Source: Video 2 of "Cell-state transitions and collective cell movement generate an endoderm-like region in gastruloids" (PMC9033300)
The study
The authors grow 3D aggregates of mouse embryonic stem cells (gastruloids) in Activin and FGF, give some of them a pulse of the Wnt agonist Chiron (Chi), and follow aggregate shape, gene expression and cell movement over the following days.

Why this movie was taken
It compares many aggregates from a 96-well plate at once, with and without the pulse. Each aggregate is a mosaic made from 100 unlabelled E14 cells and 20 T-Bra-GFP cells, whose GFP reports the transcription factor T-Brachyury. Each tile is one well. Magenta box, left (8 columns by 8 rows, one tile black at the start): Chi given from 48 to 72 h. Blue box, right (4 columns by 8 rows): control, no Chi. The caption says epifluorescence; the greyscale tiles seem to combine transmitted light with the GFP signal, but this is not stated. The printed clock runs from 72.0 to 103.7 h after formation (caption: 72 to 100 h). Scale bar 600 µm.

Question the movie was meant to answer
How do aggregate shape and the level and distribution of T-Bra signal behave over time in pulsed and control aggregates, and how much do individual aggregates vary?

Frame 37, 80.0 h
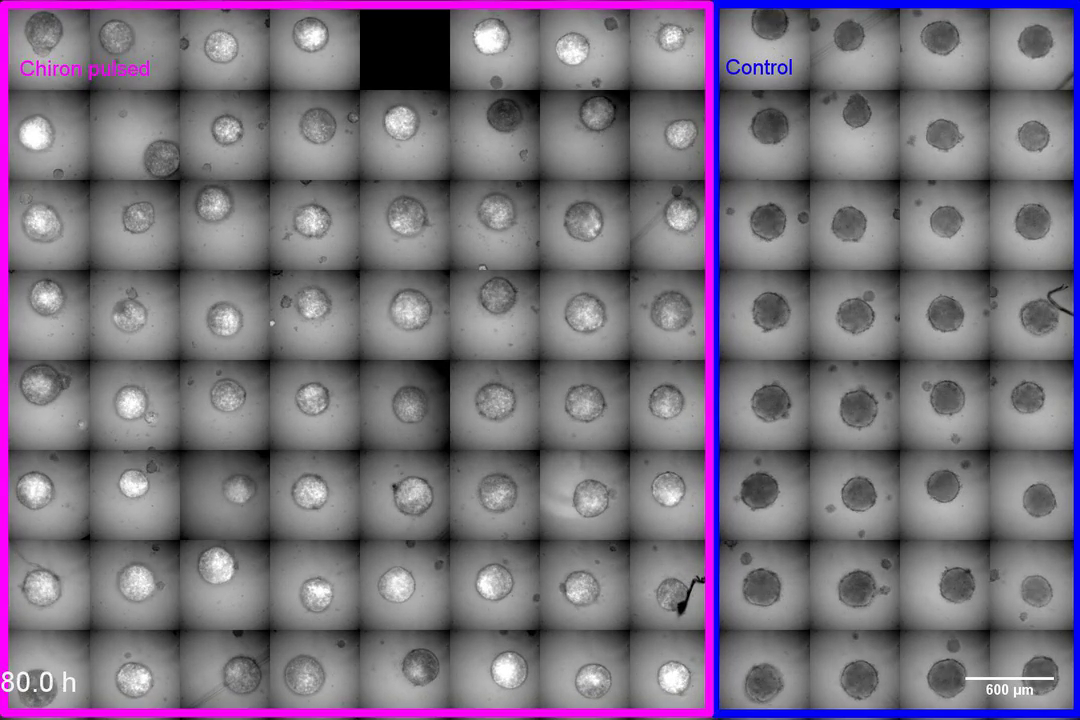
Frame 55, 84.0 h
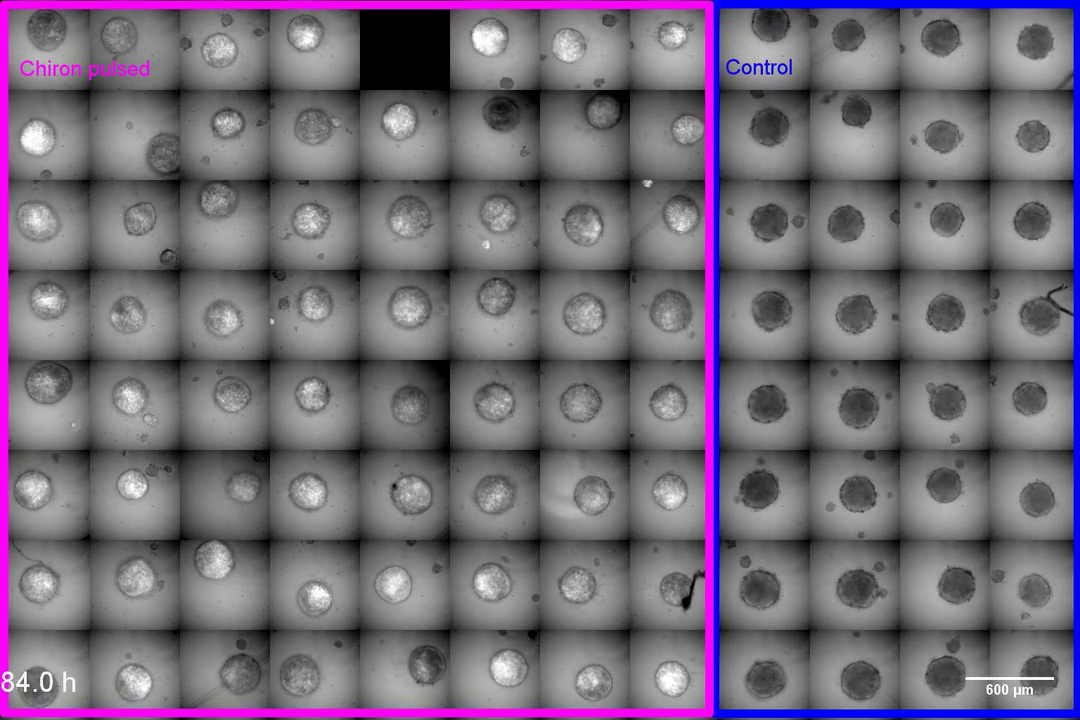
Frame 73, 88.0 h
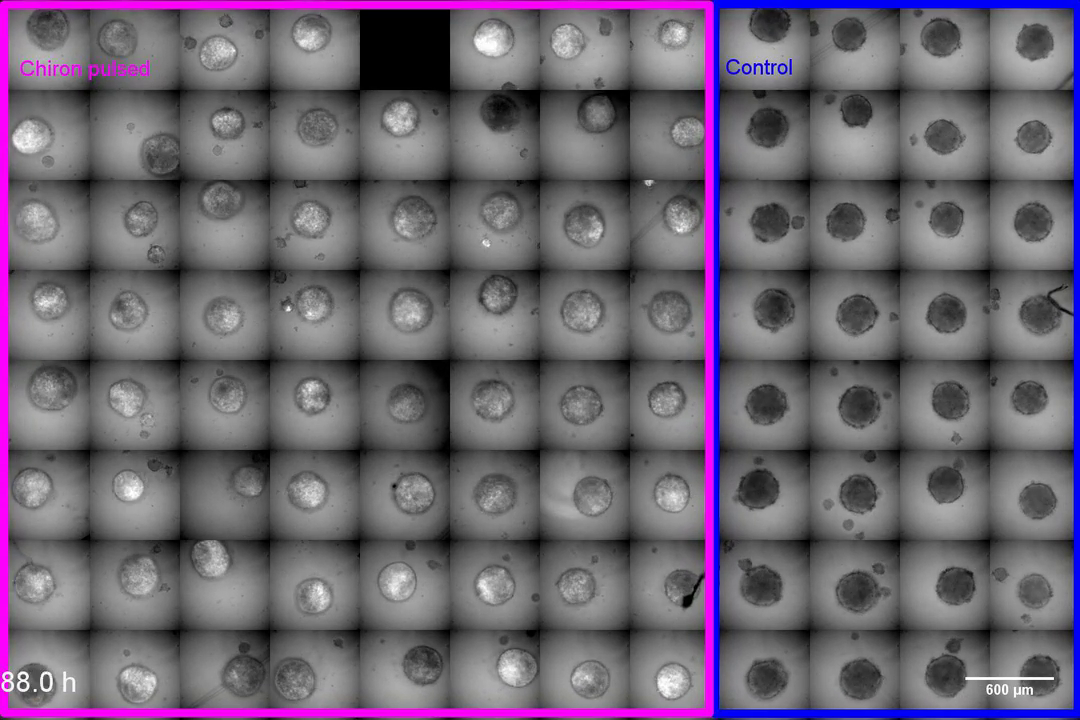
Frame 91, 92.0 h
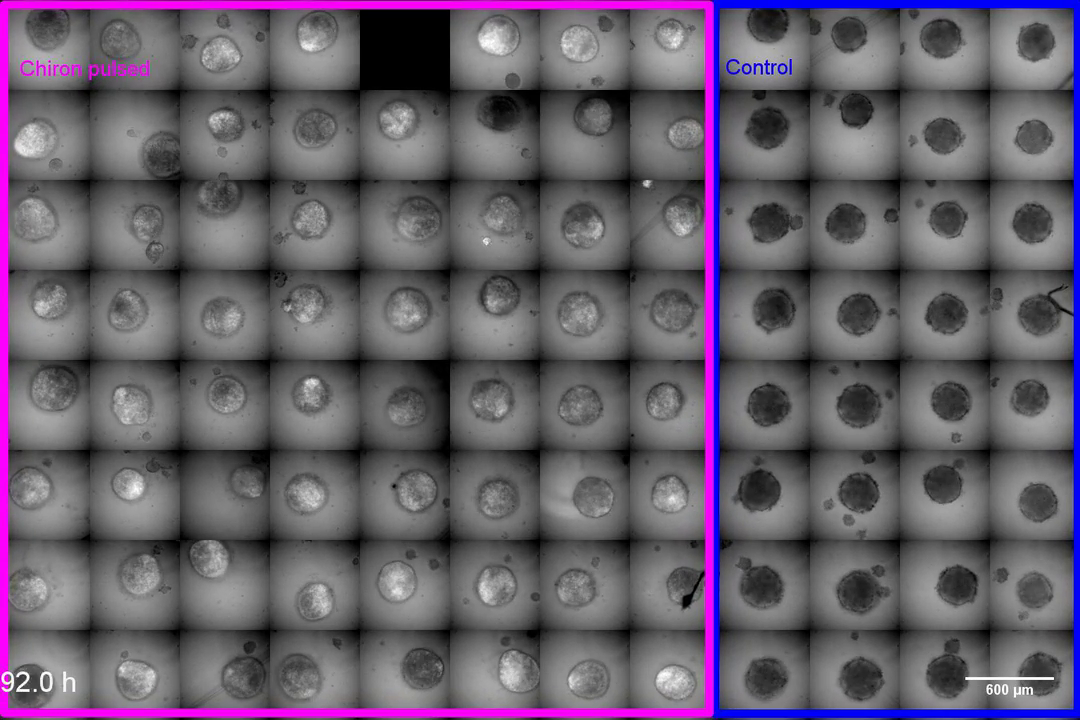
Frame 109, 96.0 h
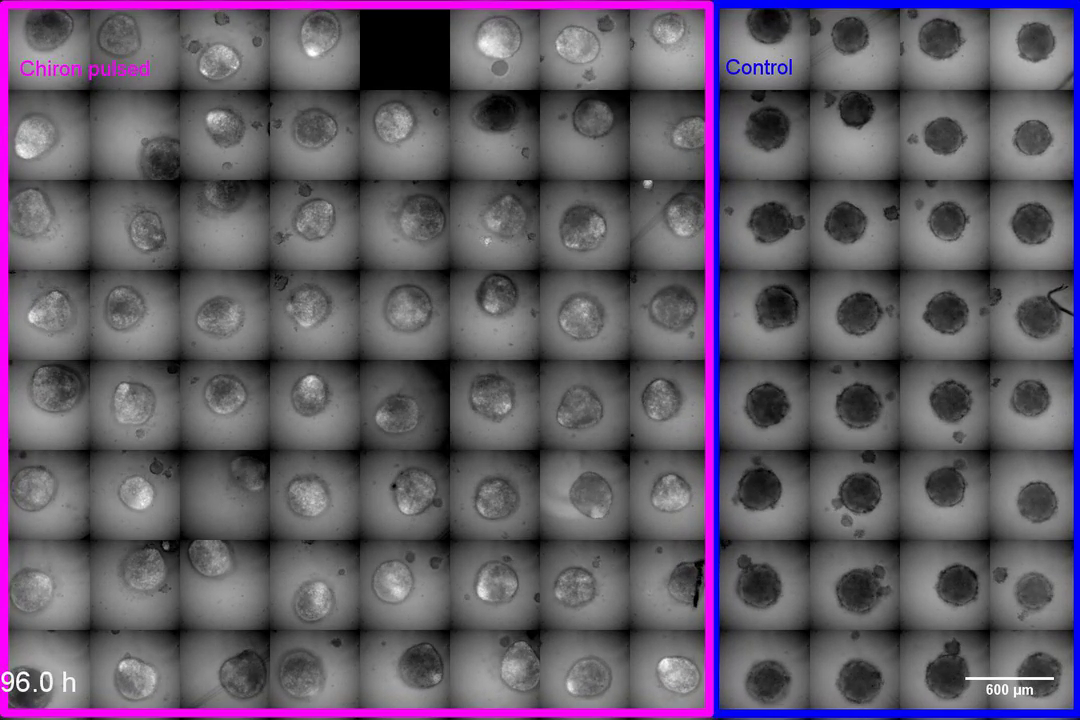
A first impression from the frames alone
A one-sided T domain visible 12 or more hours before most patches keeps its side, then resolves into two foci. Seen: a brighter T-Bra-GFP group is present on the lower-right side by about 80-81 h. It stays on that side through 84, 88 and 92 h, broadens into a crescent facing a dark region, and from about 99 h forms two separate bright regions at two corners. Rolling would have to be absent or slight for the side to persist so long. Inference: in some aggregates the axis may be biased very early after the pulse, and one broad domain may later split, as expected if T-positive cells coarsen locally or if the edge of a ring or cup is seen in projection.

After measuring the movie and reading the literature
Early bright side persists, then two foci
One Wnt-pulsed mouse stem-cell aggregate kept the same side bright for the gene reporter T-Brachyury for about a day and then gained a second bright corner, but the plate as a whole cannot show that the early bright side sets the later axis, and no aggregate was seen splitting one bright domain into two.

A gastruloid must choose one side to become its posterior, marked by T-Brachyury. The first reader saw one pulsed aggregate whose side seemed chosen many hours early, and whose T domain later became two.

The observation holds in that one well. Its bright side stays within about 30° from 72.7 to 98 h, with little in-plane rotation. Its early asymmetry is the largest of 56 measurable pulsed wells at 80 h, so it is an extreme case. The bright sector exceeds background, which absorption cannot produce. The second focus starts near 92 h, about 120° from the first, before the re-centring jump at frames 121/122.

The interpretation holds in part. Two foci are common: 14 of 51 pulsed wells at 98 h against 3 of 30 controls. All 14 had one peak at 80 h. But none has both later foci within 90° of the early one, so splitting in the symmetric sense is not seen. In the named well the first peak stays while the second sector brightens from 0.78 to 0.94 and the gap darkens. An early peak matches a later one within 30° in 7 of 14, near chance.

Whether the early side biases the axis cannot be told from this plate. With poles read by eye in 25 wells there is no link at 76-82 h and a clear one from 86-88 h. With automatic endpoints in about 50 wells a weak link exists already at 80 h (0.22 to 0.36), but control wells without T-Bra signal show as much (0.19 to 0.62). Optics can therefore account for it, and a small real effect can hide in it. Reporter cells were only 20 of 120, so early brightness may also show where they lie.

Two explanations remain for the pair of foci: two separate T poles, or a T-positive sleeve around a T-negative core, as Fig. 2 shows at the tip at 96 h. Only 3D data could separate them. In other movies both Video 6 aggregates keep their side and one gains a weak opposite focus; Video 12 goes from two flanks to one side. None of three shows one domain becoming two adjacent foci.

The source paper counts multiple poles in 18 of 64 of these wells and plots early T polarity before shape change. Turner and colleagues reported early bias and multiple poles; large aggregates also form several. What is left is the time order, one peak and then two. It is a modest addition to a known kind of variation, and its cause is untested.

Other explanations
(a) One continuous cup, ring or T-positive sleeve around a T-negative core, seen in projection as two foci: about 25%. For: Fig. 2A and 2D show T-Bra cells flanking an E-cad/Sox17 core at the tip at 96 h; bright arc widens to 180°. Against: one main peak to 90 h, foci about 120° apart at two separate protruding corners. Needs 3D.
(b) Uneven placement of reporter cells (20 of 120) setting the early bright side: about 35% as a contributor, overlapping with the others. For: mosaic design, bias by 72.7 h. Against: Video 6 and Fig. 1G show early T polarity, though their mosaic state is not established here. Untested.
(c) Division of one T domain into two: about 7%. For: broadening before the gap. Against: the first peak stays, the second rises separately; 0 of 14 wells show the symmetric version.
(d) Optical artefact: about 5% for this well, but serious for the plate tests. Controls show persistent false dipoles and false double peaks. This well's bright sector exceeds background, unlike control aggregates (mean 0.63 falling to 0.37).
(e) Out-of-plane rolling exposing a second pole: about 10%, not testable.

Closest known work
Nearest: the source, PMC9033300 (opened): same wells, multiple poles counted (18/64), early T polarity plotted. Left as new: only the time order in these wells (one peak at 80 h, two by 98 h in 14 of 14) and one well's trajectory.
PMC5702072 (Turner 2017, passages opened): T/Bra::GFP bias by 48 h, a global Chi response that relaxes to the original position, multiple T/Bra poles after 24-72 h Chi. Same: early side and multipolar outcome. Differs: no Activin/FGF throughout, longer pulse for the multipoles.
PMC11607688 (passages opened): T polarises without Chi; large aggregates can have multiple T poles. Differs: driven by size.
PMC12621816 (passages opened): model of symmetry breaking by sorting and attraction; my search words found nothing on domain splitting.
PMC13752360 (abstract opening only): aggregation and coarsening in posterior pole formation; a lead.

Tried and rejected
Edge-threshold segmentation gave no output and failed in many late wells; tracked contours replaced it (after a crash in 16), with nine bad wells dropped and one time-out near completion. Late contours cut off bright tips, so hand poles were read at 98 h by one reader, not blind to the early arrows. My first version said there was no relation before 84 h; the automatic endpoints do not support so flat a negative, so it is withdrawn. Dipole persistence was rejected as evidence either way because controls match it. The double-peak census also has false positives in controls (3 of 30 at 0.12). Searches for signal-recording gastruloid papers did not return them.

